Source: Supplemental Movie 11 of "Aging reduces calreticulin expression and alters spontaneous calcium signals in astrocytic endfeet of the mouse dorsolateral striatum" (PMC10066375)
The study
The authors compare spontaneous calcium signals in astrocytic endfeet, the astrocyte processes that ensheathe blood vessels, in the dorsolateral striatum of young and older mice, and test which calcium sources feed them.

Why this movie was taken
It is the aging-mouse (20–30 months) recording for the test of endoplasmic reticulum (ER) calcium stores. An acute striatal slice expresses mito7-GCaMP6f, a mitochondrial calcium sensor, in astrocytes by AAV; it brightens when mitochondrial calcium rises and is apparently the grey/white signal here. Red is tomato lectin in blood vessels. Labels read "No CPA" at the start and "20 uM CPA" at the end; CPA blocks the SERCA pump and depletes ER calcium. In the methods, CPA was perfused for 15 min before recording, so the two parts are probably joined recordings with a gap not shown by the clock. Whether the "No CPA" part is in normal or zero-calcium solution is not stated. Confocal, 1 frame per second; printed clock 0–200 s. Scale bar 15 µm.

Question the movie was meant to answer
Do spontaneous calcium events in endfoot mitochondria beside vessels differ without and with CPA, and if so how?

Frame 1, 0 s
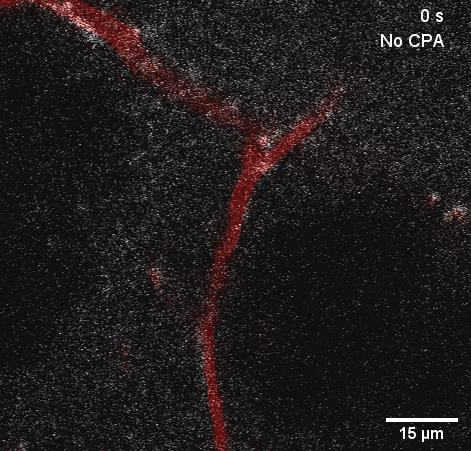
A capillary forks through the aging striatum, its wall marked by tomato lectin, and astrocytes probably wrap most of it with endfeet, as they do elsewhere in brain. The endfeet themselves are not outlined here; only their mitochondria can report, through mito7-GCaMP6f in the matrix. From other work, calcium enters astrocytes across the plasma membrane or leaves the ER through IP3 receptors, and nearby mitochondria take it up through the uniporter, driven by their membrane potential. That uptake buffers local calcium and can stimulate ATP production. SERCA refills the ER, so blocking it with CPA lets the store leak empty. The experiment asks whether mitochondrial events beside the vessel need that store.

Before CPA, matrix calcium looks low in most of the field: the sensor is faint and grainy in the surrounding neuropil, with small brighter patches in the crotch of the fork and along the wider upstream branch, where perivascular mitochondria would lie. One frame cannot show whether these patches are events in progress or mitochondria with steadily higher calcium or more sensor. The large regions nearly devoid of signal are probably myelinated axon bundles, common in striatum and poor in astrocyte processes, though uneven expression could also explain them.

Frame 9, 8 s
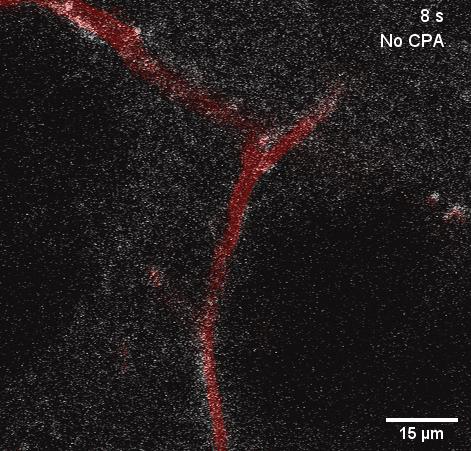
Mitochondria beside the lower capillary branch are taking up calcium, probably inside endfeet lying against the wall. Mito7-GCaMP6f first rises weakly between the fork and the faint side branch at about 3–4 s. From about 6 s it rises strongly along a strip that starts just past the side branch and runs at least 25 µm to the edge of the field, and by 8 s this strip is roughly 40–55% above rest. The stretch nearer the fork leads the brighter strip by 2–3 s, so a cytosolic signal probably travelled down the branch, although neighbouring endfeet responding in turn would look the same. The outer short branch also brightens slightly by 4–5 s. The crotch patch and surrounding neuropil do not rise with the strip, so a local matrix calcium rise fits better than a focus shift; the lectin layer cannot test this, because it is the same still picture in every frame. Uniporter uptake from a nearby cytosolic rise is the likely cause, but these frames cannot tell ER release from entry across the plasma membrane.

The patches at the fork and along the wider branch persist throughout, so they are probably steadier signal, either resting matrix calcium, denser sensor or, in aged tissue, autofluorescent lipofuscin.

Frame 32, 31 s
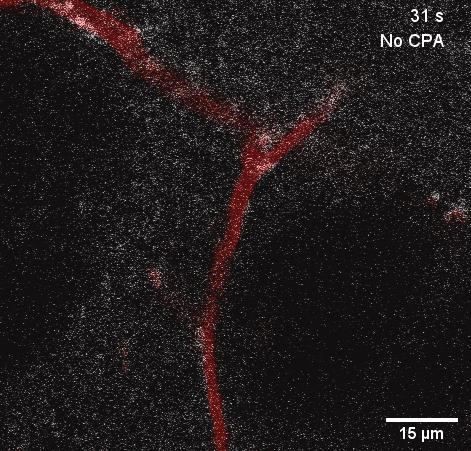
Mitochondria along the lower capillary branch lose the calcium they took up, starting almost as soon as they have filled. Mito7-GCaMP6f peaks at about 9–10 s, has lost half its rise by about 17–20 s just past the side branch and by 20–23 s farther along, and is close to its starting level by about 30 s. The crotch patch and neuropil hold steady meanwhile, so a matrix calcium fall remains likelier than focus drift.

A rise within a few seconds and a decline over about 20 s fits fast uniporter uptake followed by slower extrusion. In brain that extrusion runs mostly through the sodium–calcium exchanger NCLX, whose transcript is enriched in astrocytes [PMC10478152]. A cytosolic signal that itself lasts many seconds could also shape the decline. The short stretch still visible near the side branch at 31 s was about as bright at 0 s, so it is resting signal rather than calcium still held, and the endfoot mitochondria have largely reset.

The outer short branch stays slightly above its starting level; the extra brightness at its tip at 31 s is one grainy frame and does not show a new event.

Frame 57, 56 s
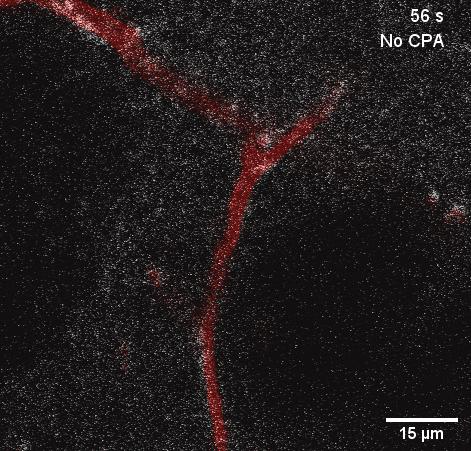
Mitochondria along the lower branch take up calcium a second time. Just past the side branch, mito7-GCaMP6f starts to climb at about 38 s, is half-risen by 39–40 s and peaks around 42–45 s at about 40% above rest; mitochondria farther along the capillary follow 2–4 s later. A separate stretch just below the fork rises by about 40% between 41 and 45 s and is nearly back to rest by 55 s, and the wall between the two brightens weakly at 42–45 s. The first rise was led from nearer the fork, whereas this one begins near the side branch, so more than one site along the wall can probably start an event. By 56 s the strip is still roughly half-elevated and falling, at a pace similar to the first event.

The crotch patch and the sites on the wider branch hold level through the whole interval, so the rise is local and those patches still read as steady signal. The outer short branch, slightly raised after the first event, has drifted back down.

Before CPA, then, the same perivascular mitochondria load repeatedly, with onsets a little over 30 s apart. A cytosolic signal recurring in one endfoot domain would explain that, whether it comes from ER release or from plasma-membrane entry.

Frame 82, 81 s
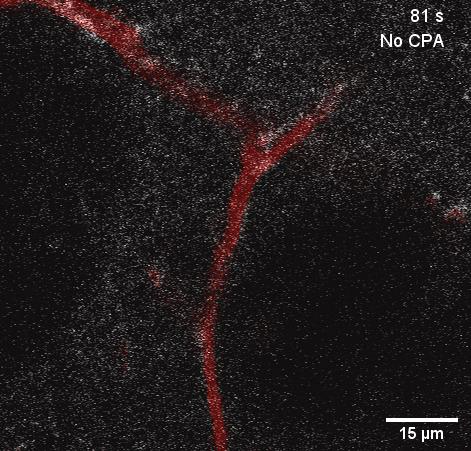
Mitochondria along the lower branch finish clearing their second calcium load and then rest. Mito7-GCaMP6f falls back to its resting level by about 63–65 s, some 20 s after its peak, so this extrusion is about as slow as after the first event. The perivascular signal then stays flat until about 79 s, with no uptake that stands above the grain.

At 80–81 s mitochondria midway between the fork and the side branch begin to brighten, by some 10–15%, along the same stretch that led the first event. Two frames make this a probable start, not yet a complete event.

The pale edge running out from the crotch along the short branch is no new uptake: it is present in averaged frames from the start and keeps its mean level through this interval. It probably reflects mitochondria at steady matrix calcium or autofluorescence, as the crotch patch beside it may.

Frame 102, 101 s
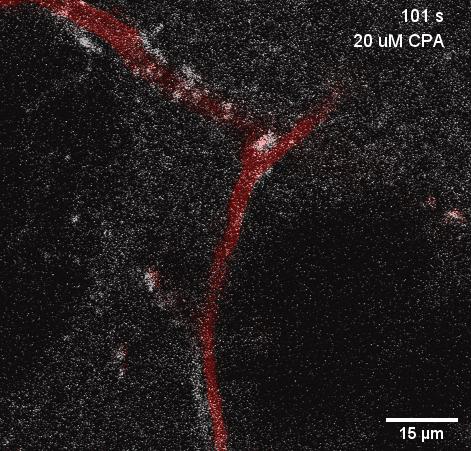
Mitochondria along the lower branch take up calcium a third time, and the signal travels. Mito7-GCaMP6f is half-risen between the fork and the side branch at about 81 s, just past the side branch by 84–85 s and at the far end of the strip by about 88 s: some 35 µm in 7 s, or about 5 µm per second. A cytosolic wave feeding mitochondria in turn would explain that order. Mitochondria just below the fork rise by about a third at 94–98 s, and a small neuropil patch 15–20 µm from the fork brightens at 82–84 s and again at 90–97 s, so astrocyte processes away from the wall are probably active too. The strip is still about half-elevated when the first recording ends at 100 s; the tissue view changes at 101 s, although the label changes at 100 s.

With SERCA blocked, the crotch, the wider branch and the small vessel fragments are brighter at 101 s, while the strip just past the side branch is dimmer than its earlier resting level. The neuropil average barely changes, arguing against a simple gain change. The whole pattern has, however, shifted by about 2 µm and matches poorly even when realigned, so a different focal plane is the simplest cause. ER leak or store-operated entry raising resting matrix calcium remains possible, but cannot be read from this step.

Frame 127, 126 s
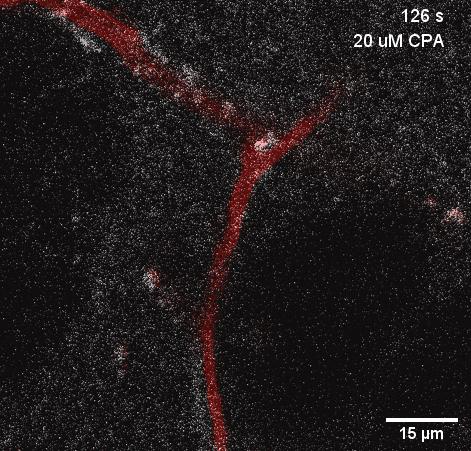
With SERCA blocked, mitochondria along the distal flank of the lower branch appear to be giving up calcium. Their mito7-GCaMP6f strip drops quickly over the first 5–10 s, then more slowly, and by 126 s is only a faint edge. The CPA recording may therefore have opened partway through an uptake event. If so, a drained ER does not abolish uptake here, and plasma-membrane entry could have supplied it. The decline is slower and less complete than the roughly 20 s clearances before CPA, however, and its rise was not recorded.

The crotch, the wider branch and the small vessel fragments dim over the same seconds, by roughly 5–25% above background, while compact spots at the far edge of the field brighten slightly. Such opposite changes suggest that part of the flank's fall comes from a small settling of focus, with bleaching another possible contributor. The brighter level at these sites since the switch therefore looks more like a steady offset, from focus or higher resting matrix calcium, than a burst of events.

No new rise is clear along any vessel wall in these 25 seconds.

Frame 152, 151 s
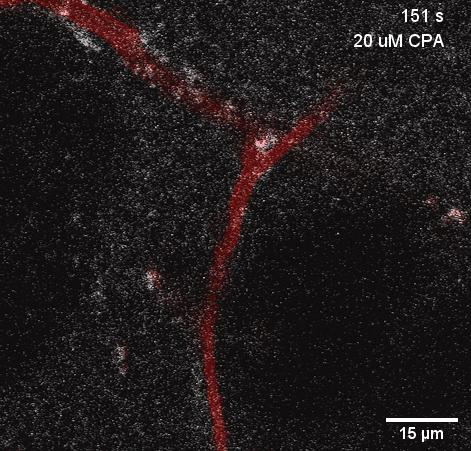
Mitochondria along the vessels stay quiet under SERCA block, with no matrix calcium rise between 126 and 151 s that exceeds the frame-to-frame grain. Those on the distal flank of the lower branch keep a faint mito7-GCaMP6f edge that loses only a little more. The earlier fall has therefore mostly levelled off, as expected if extrusion has nearly caught up, but also if part of this edge is steady sensor signal.

Mitochondria in the crotch, along the wider branch and beside the vessel fragments nearly hold their signal about 50 s into the CPA recording, dimming only slowly. There is no sign of progressive calcium loading, so any ER leak or store-operated entry is probably balanced by extrusion by now.

This silence begins to carry weight: before CPA the lower branch never went much more than 45 s between onsets, and now 50 s have passed without one. An emptied ER that can no longer support IP3-receptor release would explain it. So would a focal plane that no longer holds the responsive strip, which near the side branch is dimmer than its resting level before the drug.

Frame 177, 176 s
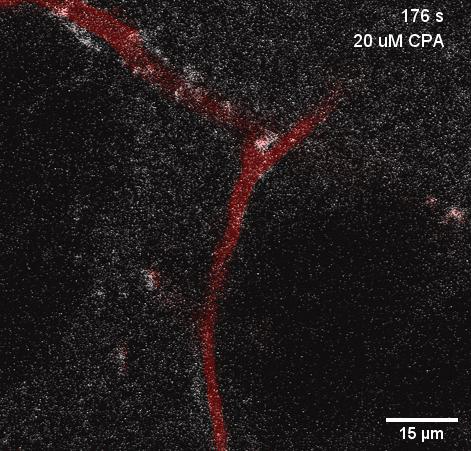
Mitochondria beside the vessels remain close to steady state under SERCA block. Between 151 and 176 s, mito7-GCaMP6f shows no rise along the fork, the wider branch or the lower branch that outlasts the frame-to-frame flicker. The faint edge on the distal flank of the lower branch slips only slightly further, so much of it is probably baseline signal, with at most a slow tail of calcium clearance or bleaching.

The crotch patch and the spots I called vessel fragments now deserve more caution. They stay compact and bright for tens of seconds and carry signal in both the sensor and lectin channels. Calcium-loaded endfoot mitochondria overlying the wall could do this, but so could broad-spectrum lipofuscin, which accumulates in aged brain. If they are lipofuscin, their gain across the switch would reflect focus rather than CPA.

About 75 s into the CPA recording, the only candidate event is still the decline at its start, whereas three uptake events had begun along the lower branch within the first 85 s without CPA.

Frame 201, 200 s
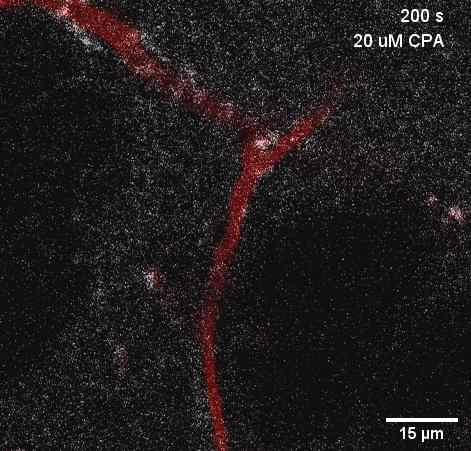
Perivascular mitochondria end the recording in the same near-steady state, with no new calcium uptake under SERCA block. From 176 to 200 s, mito7-GCaMP6f at the crotch and along the wider branch flickers without a sustained rise. The crotch patch looks slightly smaller at 200 s, but only by about as much as it varies between frames. The distal flank of the lower branch keeps its faint edge, which further supports a baseline component.

Across the movie, mitochondria along the lower branch take up calcium three times in 100 s without CPA, beginning at about 3–6, 38 and 80 s. In CPA they show one possible decline whose rise was not recorded, followed by about 100 s without an onset. If events came at random at the earlier rate, so long a silence would occur only about one time in twenty. That fits fewer events after ER depletion, since less IP3-receptor release would reach the uniporter. If the early decline was real, entry across the plasma membrane could still feed uptake. The shifted focal plane in the CPA part is the main rival explanation, so this one field suggests an ER contribution without proving it; that needs event counts across many endfeet and slices.

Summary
Astrocyte endfeet probably wrap this forked capillary, and their mitochondria take up calcium through the uniporter when cytosolic calcium rises nearby. Mito7-GCaMP6f reports that uptake. Without CPA, mitochondria along the lower branch loaded three times, starting at about 3–6, 38 and 80 s. Each time the strip past the side branch rose by about 40–55% within a few seconds. After the first two events it returned to rest over about 20 s; the third was still half-elevated when that recording ended. Fast uptake and slower extrusion would explain this. The third event travelled along the wall for some 35 µm at about 5 µm per second. Mitochondria just below the fork joined at 41–45 and 94–98 s, and a neuropil patch flashed at 82–84 and 90–97 s.

From 101 s, in CPA, the crotch, the wider branch and the vessel fragments were brighter, but the tissue had shifted by about 2 µm and probably lay in a different focal plane. The distal lower flank and these sites then dimmed, fastest over the first 5–10 s. No new uptake event was clear through 200 s.

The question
In this field, events beside the vessel went from three in 100 s without CPA to no recorded onset in about 100 s with it. The CPA part had low enough grain to show a rise about half the size of the weakest strip event. At the earlier rate, chance alone would give such a silence about one time in twenty. This favours an ER contribution to endfoot mitochondrial calcium in the aging striatum. It does not prove one: the focal plane changed between recordings, the most responsive stretch became dimmer than its resting level, and this is one field. The decline at the start of CPA may be the tail of an uptake event; if so, uptake can occur with SERCA blocked. A companion recording (Supplemental Movie 10) also shows far less activity in CPA, with some clear rises remaining. The bath calcium in the first part is unknown. With no full event in CPA, I cannot compare event size or duration.

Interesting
1. Events recur in the same strip every 33–45 s but start in different places: nearer the fork in the first and third, near the side branch in the second, with a separate rise just below the fork. Several endfeet, or several release sites in one endfoot, may take turns. Confidence in the recurrence is high, in the starting sites moderate. Test: image cytosolic and mitochondrial calcium together with an endfoot membrane label, and block IP3 receptors.

2. Several perivascular sites start the CPA part brighter and dim, while spots at the far edge brighten slightly. Settling focus and bleaching explain much of this; store-operated entry could add to it. Confidence in the dimming is high, in a calcium cause low. Test: record continuously through wash-in with a calcium-insensitive mitochondrial marker, with and without external calcium or Orai blockers.

3. The crotch patch persists throughout and carries signal in both channels. It could be lipofuscin, perhaps in a pericyte or perivascular cell at the branch point, or sensor overlying the vessel. Confidence in its persistence is high, in its identity low. Test: examine its emission spectrum in uninjected aged and young slices, and stain for pericytes and macrophages.

